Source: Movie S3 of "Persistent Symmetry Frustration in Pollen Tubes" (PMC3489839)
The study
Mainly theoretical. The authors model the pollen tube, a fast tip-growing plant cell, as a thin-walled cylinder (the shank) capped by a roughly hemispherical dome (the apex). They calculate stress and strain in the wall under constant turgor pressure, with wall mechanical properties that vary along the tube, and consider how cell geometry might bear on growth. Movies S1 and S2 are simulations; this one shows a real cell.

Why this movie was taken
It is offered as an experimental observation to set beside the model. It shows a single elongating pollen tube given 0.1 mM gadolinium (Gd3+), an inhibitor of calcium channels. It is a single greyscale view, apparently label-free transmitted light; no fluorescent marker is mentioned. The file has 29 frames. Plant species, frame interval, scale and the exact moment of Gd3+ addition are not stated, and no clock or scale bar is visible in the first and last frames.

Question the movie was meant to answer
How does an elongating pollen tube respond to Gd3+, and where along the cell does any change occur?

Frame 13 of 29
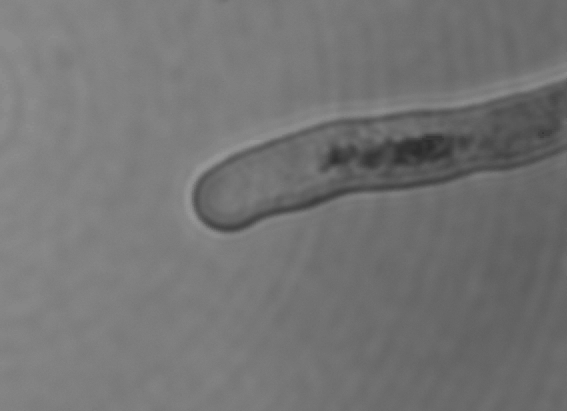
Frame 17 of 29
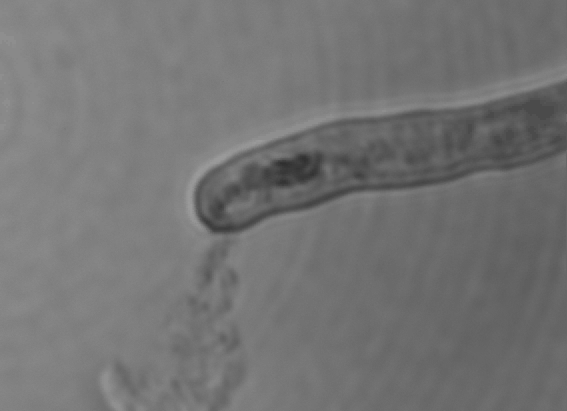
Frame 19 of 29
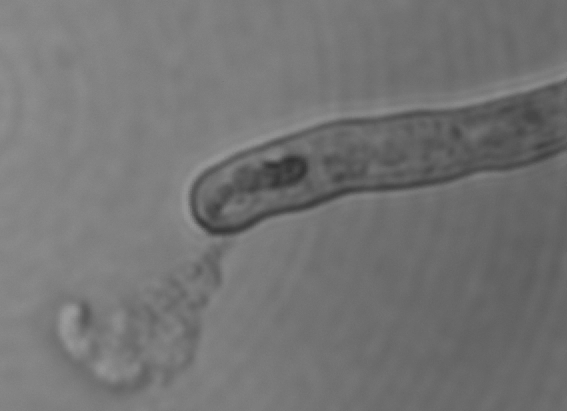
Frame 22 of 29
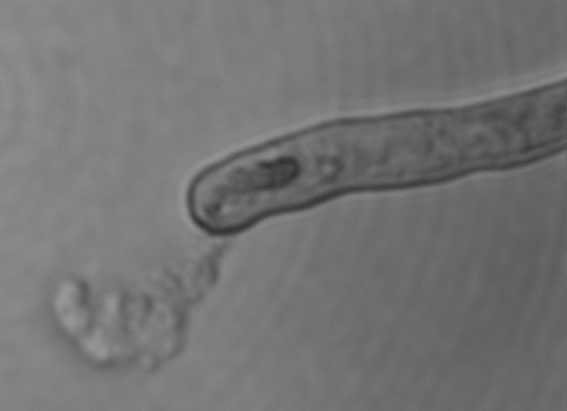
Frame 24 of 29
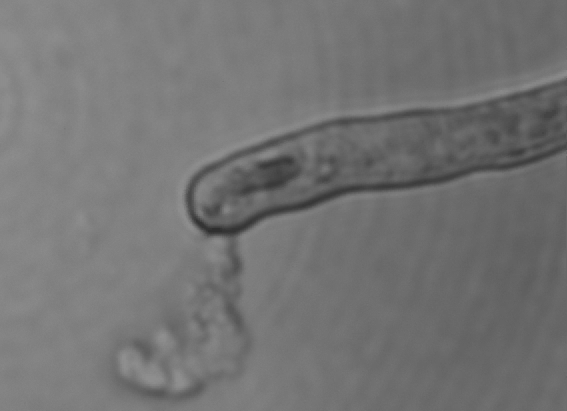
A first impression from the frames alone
The wall fails in a restricted place off the pole, near the dome-shank transition. Frames show: between frames 16 and 17 a granular jet appears from one side of the dome, with a flattened facet and a sharp corner there. The pole and the shank stay unbroken. Established knowledge: the pole receives the softest new pectin, so a simple weakest-material view would place failure at the pole. Inference: failure may be set by where stress or strain is high relative to local stiffening, in a ring beside the pole. This is the kind of location a model with graded wall properties can predict. One tube cannot separate this from a chance defect or show that Gd3+ caused it.

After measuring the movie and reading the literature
Pollen tube bursts beside its tip, already reported
One growing pollen tube treated with gadolinium burst through the side of its rounded end rather than at the very tip, which the authors' own movie legend, discussion and conclusion already say.

A pollen tube has a thin, freshly made wall over its dome and a stiffer wall along its shank, so the place where it bursts may tell which part carries most load for its strength. What cannot be tested here comes first: there is one burst in one tube, no control, no wall measurement and no out-of-plane view. Neither the cause nor a role of gadolinium can be shown.

The event is real. Between frames 16 and 17 the image difference doubles while the background does not change, and a jet of contents is then present in all 13 remaining frames. The dome is close to a circle. Just outside the wall the jet lies at 84-90 degrees in image angle and the axis at about 155, so it leaves about 65-71 degrees from the pole, or 55-79 allowing for the uncertain growth direction and the later shift of the jet. That is somewhat short of the dome base. A new sharp corner lies nearer the pole, at about 45 degrees. The hole itself is not resolved, and extending the jet back to the wall failed because the corner interferes. The exit is therefore off the pole in projection, but mid-dome is not excluded. On bursting, the pole moves in by 4.3 pixels and the shank by at most 1, though defocus alone can shift the dome edge by 2-3.

The proposed reason, high strain relative to stiffness in a ring, is plausible but did not gain support. In the two frames before the burst the tip became more pointed, while the width near the dome base changed by less than a pixel. The largest outward step was at the pole, not at the burst side. The source model itself gives a strain peak in that zone for one symmetry and a minimum for the other. A local weak spot explains a one-sided break equally well.

The source paper already makes the claim in the movie legend, the Discussion and the Conclusion. None of its seven figures shows the burst, and its other two movies are simulations. A follow-up paper cites the same movie for the same claim. Another paper describes a small tip area that bursts under hypotonic shock or calcium removal, so the generality is disputed.

Verdict: the observation holds for 1 of 1 tube, the interpretation is the authors' own and only partly supported, and nothing important is new. I add an approximate angle and the lack of a clear bulge at the dome base beforehand.

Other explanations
1. Chance local defect or asymmetric wall (about 40%). For: one-sided rupture, on the side where the flank is concave behind the dome; an axisymmetric ring gives no reason for a side. Against: no defect visible beforehand.

2. Late pole-led deformation under Gd3+ strains or thins new wall, with failure in the flank of the sharpening dome (about 25%). For: tip sharpening in frames 15-16; the legend says it exploded after Gd3+. Against: the addition frame is unknown, there is no control, and thickness is not measured.

These and the ring (about 30%) are alternatives for cause; about 5% is left for anything else.

3. On site, not cause: an out-of-plane hole with the jet emerging from under the outline (about 20%). For: unbroken outline, corner and jet root about 22 deg apart, jet root shifting about 10 deg between frames 22 and 24. Against: a sharp new corner close by.

4. Editing or focus artefact of the burst itself (under 3%): jet in 13 of 13 later frames, shank and background registered; defocused frame 6 has no jet. Focus does remain a rival for the 1-3 px wall shifts.

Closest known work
Nearest: PMC3489839 (source, opened): same cell, same claim of rupture beside the pole, same mechanical explanation. Left as new: only an approximate projected angle (about 55-79 deg, jet) and the pre-burst shape measurements in one tube.

PMC3833986 (passages): follow-up that cites this Movie S3 and repeats that tubes almost always rupture at the transition zone; no new burst counts in those passages.

PMC3353927 (passages; its figure was not viewed): the Fig. 1B legend describes a small tip area that bursts in Mahonia and Lilium under hypotonic shock or calcium removal. Same kind of event, different agents and stated site; this conflicts with 'almost always at the transition'.

PMC3830494 (passages): mercury causes tip bursting, with wall thinning predicted by its model. Different agent and stated site.

PMC4844286 (passages): review of bursting after pectin or cellulose disturbance; no comparison of burst sites in those passages.

PMC5158026 (passages): no bursting at channel bends; not relevant.

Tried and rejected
Correction: my earlier statement that widths 63-79 px behind the tip showed no ring bulge was withdrawn. Those profiles were at fixed image positions and lay behind the dome base. The test was rerun at distances from the moving tip: front narrower by 1.2-3.7 px at 8-20 px, wider by at most 0.8 px at 28-46 px in frames 15-16. Frame 16 alone is about 1.3 px wider than average at 28-32 px, but defocused frame 6 shows a similar +1.5 px at 28 px, so a swelling near 1 px cannot be excluded.

Extrapolating the jet to the wall failed. The pre-burst control of the jet detector was -1.0 to -1.9 in frames 10 and 13 but -7.6 and -4.0 at 8 and 12 px in frame 16, probably because the dome front had advanced; at 17 px it was -1.0.

Circle fits for frames 17-19 (residual 3.4-5.8 px) were dropped because the edge finder jumped to organelles. Pole radii in a check were clipped at 23 px and re-measured in a check. Some post-burst widths were wrong for the organelle reason. Dome enlargement from frame 17 to 29 (pole 32.1 to 40.7 px) mixes rebound, focus and possible swelling. Ten literature searches found no survey of burst sites.

